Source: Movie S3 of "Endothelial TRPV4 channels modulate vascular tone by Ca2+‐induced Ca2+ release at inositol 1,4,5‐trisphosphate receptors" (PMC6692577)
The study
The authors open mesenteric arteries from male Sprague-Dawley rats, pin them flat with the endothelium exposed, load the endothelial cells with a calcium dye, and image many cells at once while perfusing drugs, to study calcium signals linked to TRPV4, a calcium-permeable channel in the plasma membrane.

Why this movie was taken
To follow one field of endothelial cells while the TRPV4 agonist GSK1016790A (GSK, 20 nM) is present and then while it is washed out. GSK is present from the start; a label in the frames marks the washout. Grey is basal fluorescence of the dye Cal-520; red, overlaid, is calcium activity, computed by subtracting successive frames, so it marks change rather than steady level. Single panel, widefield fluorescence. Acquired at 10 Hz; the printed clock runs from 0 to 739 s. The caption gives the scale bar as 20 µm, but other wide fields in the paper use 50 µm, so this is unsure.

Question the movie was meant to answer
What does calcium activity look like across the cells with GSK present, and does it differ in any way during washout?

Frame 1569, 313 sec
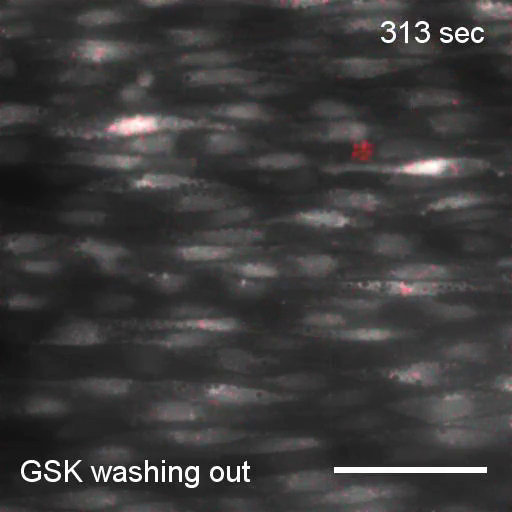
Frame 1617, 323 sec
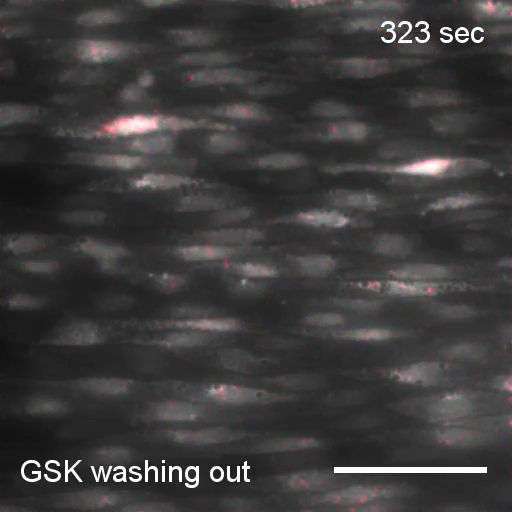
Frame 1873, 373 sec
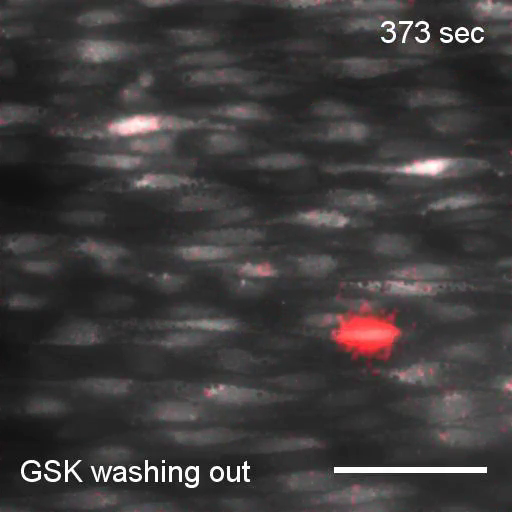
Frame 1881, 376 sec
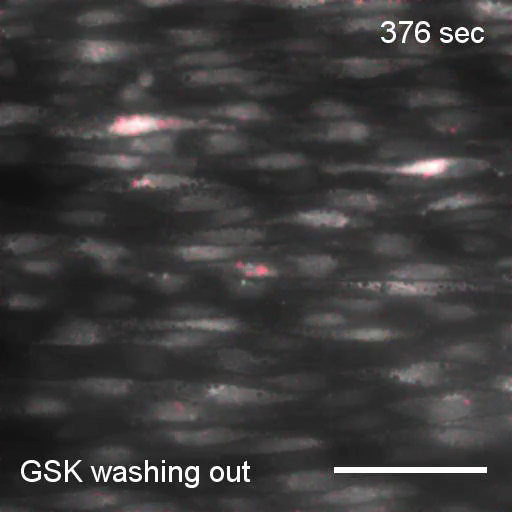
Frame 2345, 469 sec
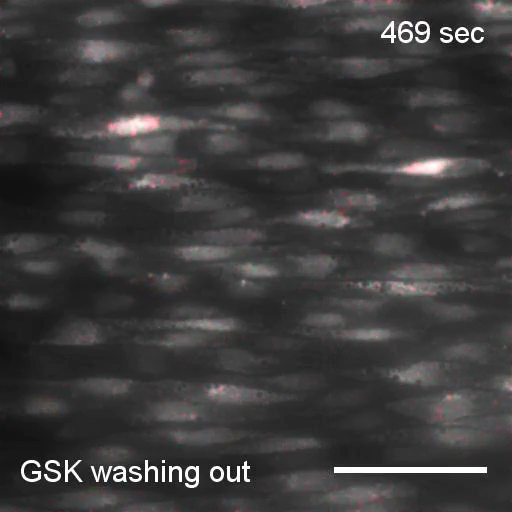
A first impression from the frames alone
One subcellular calcium site appears to reopen for more than seven minutes of washout. Seen: the notes record this site from 642 to 739 s. The contact sheets show a compact patch in what looks like the same place at 274 and 313 s, and activity in the cell directly above at 123 and 379 s. Inference: this is a fixed IP3-receptor or channel cluster that keeps opening after whole-cell events stop, and may once have started them. A site this stable with little agonist left is not explained by GSK-driven TRPV4 entry alone.

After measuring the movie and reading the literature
One tiny calcium spot resumes late in washout
After the drug was washed off, one spot a few micrometres wide beside an artery-lining cell kept flashing with calcium in two bouts, separated by about five nearly silent minutes, resembling the fixed-site flashes already known in this tissue.

Blockers, calcium-free solution, the pre-GSK record of this spot and full-rate data are what would identify the mechanism; none is available, so only the events are seen and their cause is inferred.

Rat mesenteric endothelium was bathed in the TRPV4 agonist GSK, which drives calcium waves, then washed. One compact patch beside an upper cell recurs in place, SD 1.4 by 3.3 px, in 18 episodes from 227 to 739 s. It is the most recurrent of 16 dim-area sites with at least five episodes. Drift is negligible and bright-cell speckle does not reach it. With the 50 µm bar of Fig S9, it measures about 3.3 by 4.6 µm.

Two parts of the reader's account fail or narrow. The site was not steadily active: six episodes came before 320 s, one in the next 280 s and eleven after 600 s. And it did not launch the 123 s bout, whose wave lay left of the site at 120.4 s and swept over it by 123.2 s. None of nine isolated late events was followed by an upper-cell event, one having no later frame. For the 171 and 186 s waves the sampling cannot tell.

Endothelial cells in unstimulated arteries have fixed spots that release calcium through IP3 receptors. Pulsars are given as about 14 µm² and 0.08 Hz; this site gives about 11.5 µm² and at least 0.08 Hz late. The same laboratory reports drug-free local events in this tissue. I infer renewed basal activity of this kind, about 55%. Against it, TRPV4 sparklets are quoted at about 11 µm², recurring spots under GSK are called TRPV4-mediated in Fig S4, and basal sites gave only about two events per minute. Residual TRPV4 opening remains possible, though activity rose late rather than decaying. A cross-axis shape keeps a smooth-muscle or myoendothelial contact open. In S1 one border patch repeats before GSK, weak support.

The paper says propagating waves stop on washout, which this does not contradict. Fig S4 already shows recurring local sites under GSK that whole-cell traces miss. The Fig S9 end composite shows no red here; a mean over that minute would hide so brief a signal. S3 shows nearly quiet fields after washing.

What remains is a strong restart at one of 16 sites, three events at a second, and none after 600 s at nine of 16. It is a real, well-localised observation, most probably another instance of a known event.

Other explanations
(1) Residual or basal TRPV4 opening at a fixed site, possibly with local store release, about 22%. For: size; recurring local sites under GSK called TRPV4-mediated in Fig S4. Against: events went from 6 to 1 to 11 across 200-320, 320-600 and 600-739 s, not the fall expected from drug loss; sparklets are described as very infrequent at rest. Not excluded. 
(2) Smooth muscle or myoendothelial contact seen through the endothelium, about 12%. For: patch elongated across the vessel axis, median 77° against 20° elsewhere. Against: elongation only 1.3, length about 5 µm, no extension along a muscle cell. A myoendothelial projection would fit both this and the best explanation. 
(3) Local damage or focus change, about 5%. For: late restart. Against: no drift, stable mean grey. 
(4) Codec or subtraction noise, about 2%. Against: dim place, compact, far above chance. 
(5) Other, about 4%.

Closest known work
Nearest opened: PMC6791503 (passages; same laboratory): unstimulated rat mesenteric endothelium with Cal-520, 8.9 sites and 18.9 events per field, 2.0 events per site in 60 s in WKY, IP3R-mediated, mostly near myoendothelial projections. Same: tissue, dye, local sites without drug. Differs: no GSK or washout, 60 s only. What is left as new is only the multi-minute history at one site: active, nearly silent, active again during washout. 
PMC6692577 Fig S4 (source, opened): recurring local sites under GSK, not washout. 
PMC10706333 (review, passages): pulsars spatially fixed, repeating, about 14 µm², 0.08 Hz; TRPV4 sparklets about 11 µm². Its primary papers were not opened. 
PMC6891240 (passages): spontaneous store-derived signals in rat mesenteric endothelium in Ca-free solution. 
PMC7139994 (passages): basal Ca event sites similar in number in endothelial TRPV4 knockout carotids, though small events are deficient, which leaves room for rival 1.

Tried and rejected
First detector was dominated by speckle in bright cells; the window ranking without brightness limits put bright cells first; both replaced by smoothed compact blobs in dim, rarely red areas. S1 analysis failed twice, rerun; S1 counts after GSK are dominated by broad responses and were not used. My first draft said 12 isolated late events lacked an upper-cell response; a check tests only 9, corrected here. True duration and interval regularity were not measurable. Searches for persistence after GSK washout gave no matching title or opening.

